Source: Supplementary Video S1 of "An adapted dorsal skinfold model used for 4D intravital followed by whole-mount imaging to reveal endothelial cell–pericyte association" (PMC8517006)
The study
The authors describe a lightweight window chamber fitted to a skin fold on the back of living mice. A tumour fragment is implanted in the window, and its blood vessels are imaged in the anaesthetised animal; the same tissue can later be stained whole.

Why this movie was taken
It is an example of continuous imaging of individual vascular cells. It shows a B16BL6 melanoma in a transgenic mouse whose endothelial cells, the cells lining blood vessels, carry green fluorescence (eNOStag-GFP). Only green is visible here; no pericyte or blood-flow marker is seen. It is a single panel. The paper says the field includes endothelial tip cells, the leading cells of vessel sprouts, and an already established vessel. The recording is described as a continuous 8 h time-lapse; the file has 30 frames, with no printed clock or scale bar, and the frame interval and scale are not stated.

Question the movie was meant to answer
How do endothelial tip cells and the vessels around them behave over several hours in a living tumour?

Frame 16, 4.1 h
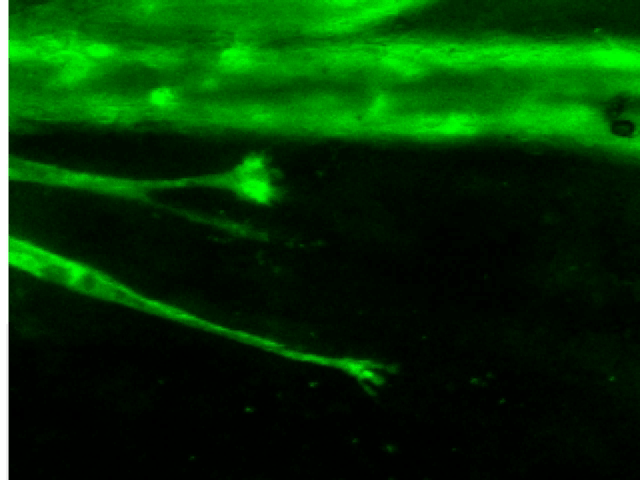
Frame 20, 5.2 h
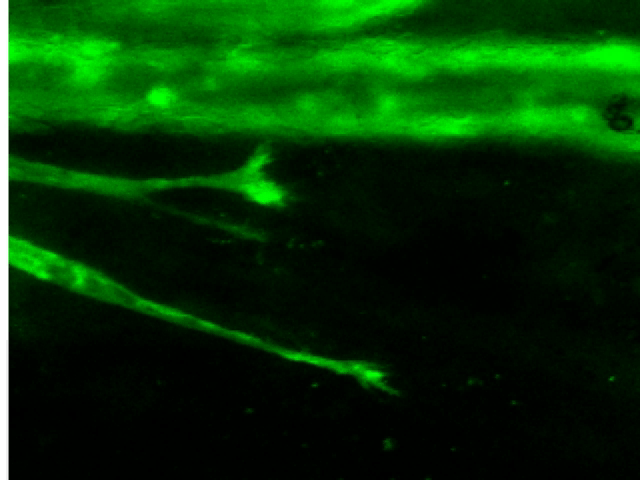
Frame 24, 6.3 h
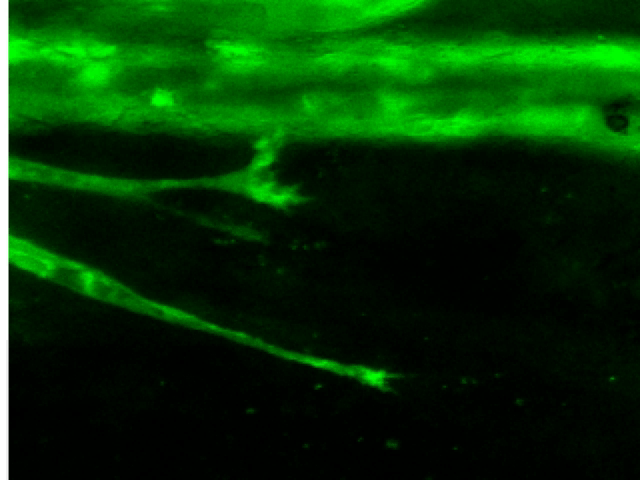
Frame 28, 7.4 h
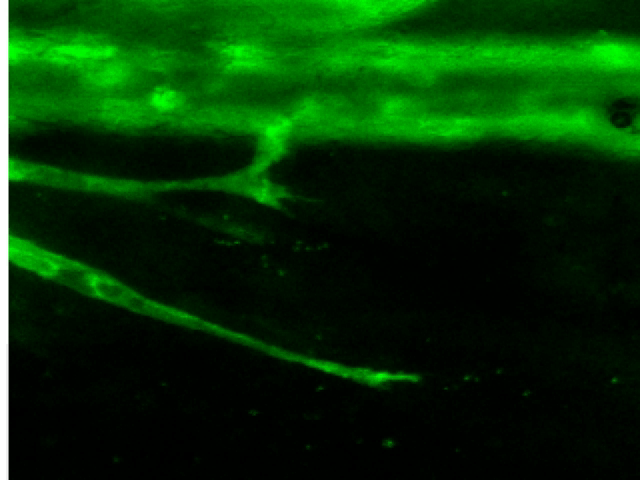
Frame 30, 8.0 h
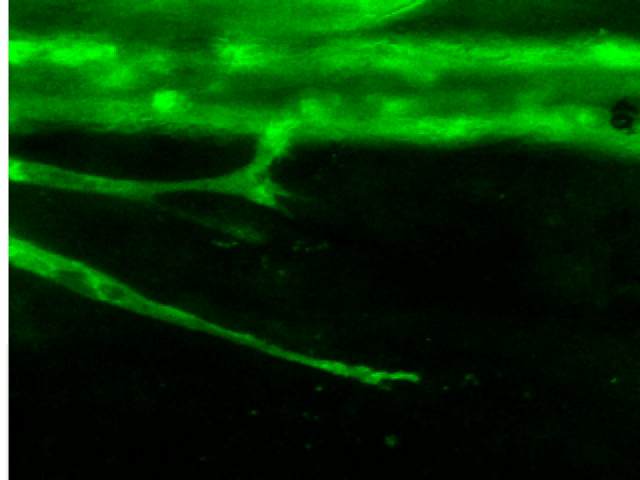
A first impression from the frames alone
A bright patch creeps along the established vessel wall while other landmarks stay put. The notes say the vessel's bright spots hold their spacing. In the close-ups this diffuse patch moves along the vessel in the direction the sprouts grow, from about 4.7 h to 8.0 h. Its gap to the round bright spot shrinks by roughly a third or more, while that spot and the sprout's fork point shift only slightly, so tissue drift does not explain it. The bright bridge in the unbranched stalk moves the same way over a similar period. Inference: an endothelial cell, or its eNOS-GFP-rich Golgi region, may be moving within the wall of a vessel that looks inactive from outside. The vessel could then be remodelling internally even though it sends out no sprout. A labelled cell on the wall, or a depth change revealing different parts of a tilted cell, could look the same.

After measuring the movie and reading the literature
One bright patch creeps along a tumour vessel
In one living mouse tumour, one bright patch on the wall of an established blood vessel crept along it for about five hours while most nearby patches moved far less; a lining cell moving inside the wall is likely, but cell identity was not tested.

What cannot be tested comes first: this movie has no z-stack, nuclear or junction marker, flow tracer or scale. Whether the patch is a cell, an endothelial cell or its Golgi alone is inferred.

The wide vessel carries several bright GFP patches. In this mouse line GFP sits in endothelial Golgi and membrane, so patches plausibly mark lining cells. The reader reported one patch creeping along the wall while other landmarks stay.

The shift is there, in one patch of one vessel in one movie. Its gap to the round spot falls from 74 to 44 px over frames 18-30, and from 99 px at frame 12. After registration to that spot, four row bands move 42-47 px. Of 10 reliably tracked neighbouring patches, eight move 10 px or less and two move 14 and 19 px the same way. The edge of the bright block just above stays at x=111-117, which speaks against drift or stretching. The motion pauses over frames 22-26, so it is not steady.

Some measurements oppose this reading. An unrestricted tracker slipped, probably to the upper wall, and did not follow a steady path. One moving blob beats two fixed blobs at two of four widths, ties at one and narrowly loses at one; three fixed blobs, a more flexible model, fit better at all four. Several fixed patches appearing in turn, as focus or vessel roll changes, therefore remains possible. The patch also changes shape and fades. Grid templates on the streaky upper wall gave some large shifts.

Two of the reader's supports are weaker. The fork moves 11 px, and the stalk's bridge travels with a shaft that shifts about 20 px.

I favour an endothelial cell moving within the wall, at about 55%. Its displacement is of the order of the longest sprout tip's, 39 px relative to the same spot. Direction relative to flow and any link to the nearby sprout contact are untested. Movie S2 has no comparable vessel.

The paper describes S1 only as tip cells branching and re-connecting. Figs 7-10 and the supplement do not show this event. The group's earlier paper defined phalanx cells by absence of movement. The nearest opened result is the wounded cornea, where 13.7% of endothelial cells in lumenised vessels migrated and 67.3% stayed still. What is left as new is one candidate in a tumour vessel at ~17 min sampling. My five searches of open papers found no tumour equivalent.

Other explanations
- Golgi repositioning or shape change within a cell that stays. For: streak becomes blob and fades. Against: 42-47 px is about two round-spot widths, long for this though endothelial cells are elongated. About 18%.
- Depth change or vessel roll revealing an oblique structure, or several fixed patches in turn. For: oblique start, three-fixed fit better at all widths, pause. Against: after y-registration all four row bands still move 42-47 px; the upper-wall edge at the same x stays; kymograph band looks continuous. Needs a z-stack; the sharpness measure was uninformative. About 17%.
- GFP-bearing non-endothelial cell crawling on the wall. For: no identity marker. Against: slow for a leukocyte; as diffuse as neighbouring patches. About 7%.
- Tissue drift or local strain. For: fork +11, sprout shaft +20 over 18-30; two surveyed patches +14 and +19. Against: upper wall just above +2, spot +6, top stripe +4. About 3%.

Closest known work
- PMC6045577 (passages opened), nearest: wounded mouse cornea, bright endothelial somas in lumenised vessels tracked against static neighbours, generally 24 h apart: 67.3% static, 13.7% migratory, 19.0% unclear. Same: endothelial movement inside vessels among static neighbours. Left as new here: one candidate in a melanoma vessel, sampled about every 17 min; flow unknown, identity unproven.
- PMC6018425 (passages opened): same group and mouse line; GFP in Golgi and membrane; phalanx cells defined as not moving over 12 or 24 h. Differs: emphasises quiescence in established vessels.
- PMC4401640 (abstract only): polarised endothelial migration in developmental vessel regression.
- PMC6119192 (abstract only): junction-based lamellipodia drive endothelial rearrangement in vivo.

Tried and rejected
- Whole-image phase correlation: ~0 in x along the axial vessel; landmarks used.
- Laplacian sharpness: too insensitive.
- Grid templates: at y=76, x=40 and 80 gave +41 and +46, and x=160-280 gave +2 to +4. At other grid points there were large shifts, some with poor matches and some not: y=54 gave +27, +30, +43, +32 at x=200, 280, 480, 520 (NCC 0.59-0.88); y=98 gave -21 at x=280 (0.93) and +21 at 480 (0.65). The surveyed peaks do not show these sizes, but streaky upper-wall texture is not reliably static.
- Survey seeds at frame 18: several large shifts of either sign, mostly with failed round trips; one at (56,469) moved -31 with round-trip error 0, probably capture by a neighbour.
- Unrestricted 2D patch tracking: failed.
- Second mover near x=380: 376 to 389 in one tracker, ~0 in another; not counted.
- Link with the nearby anastomosis: not testable.

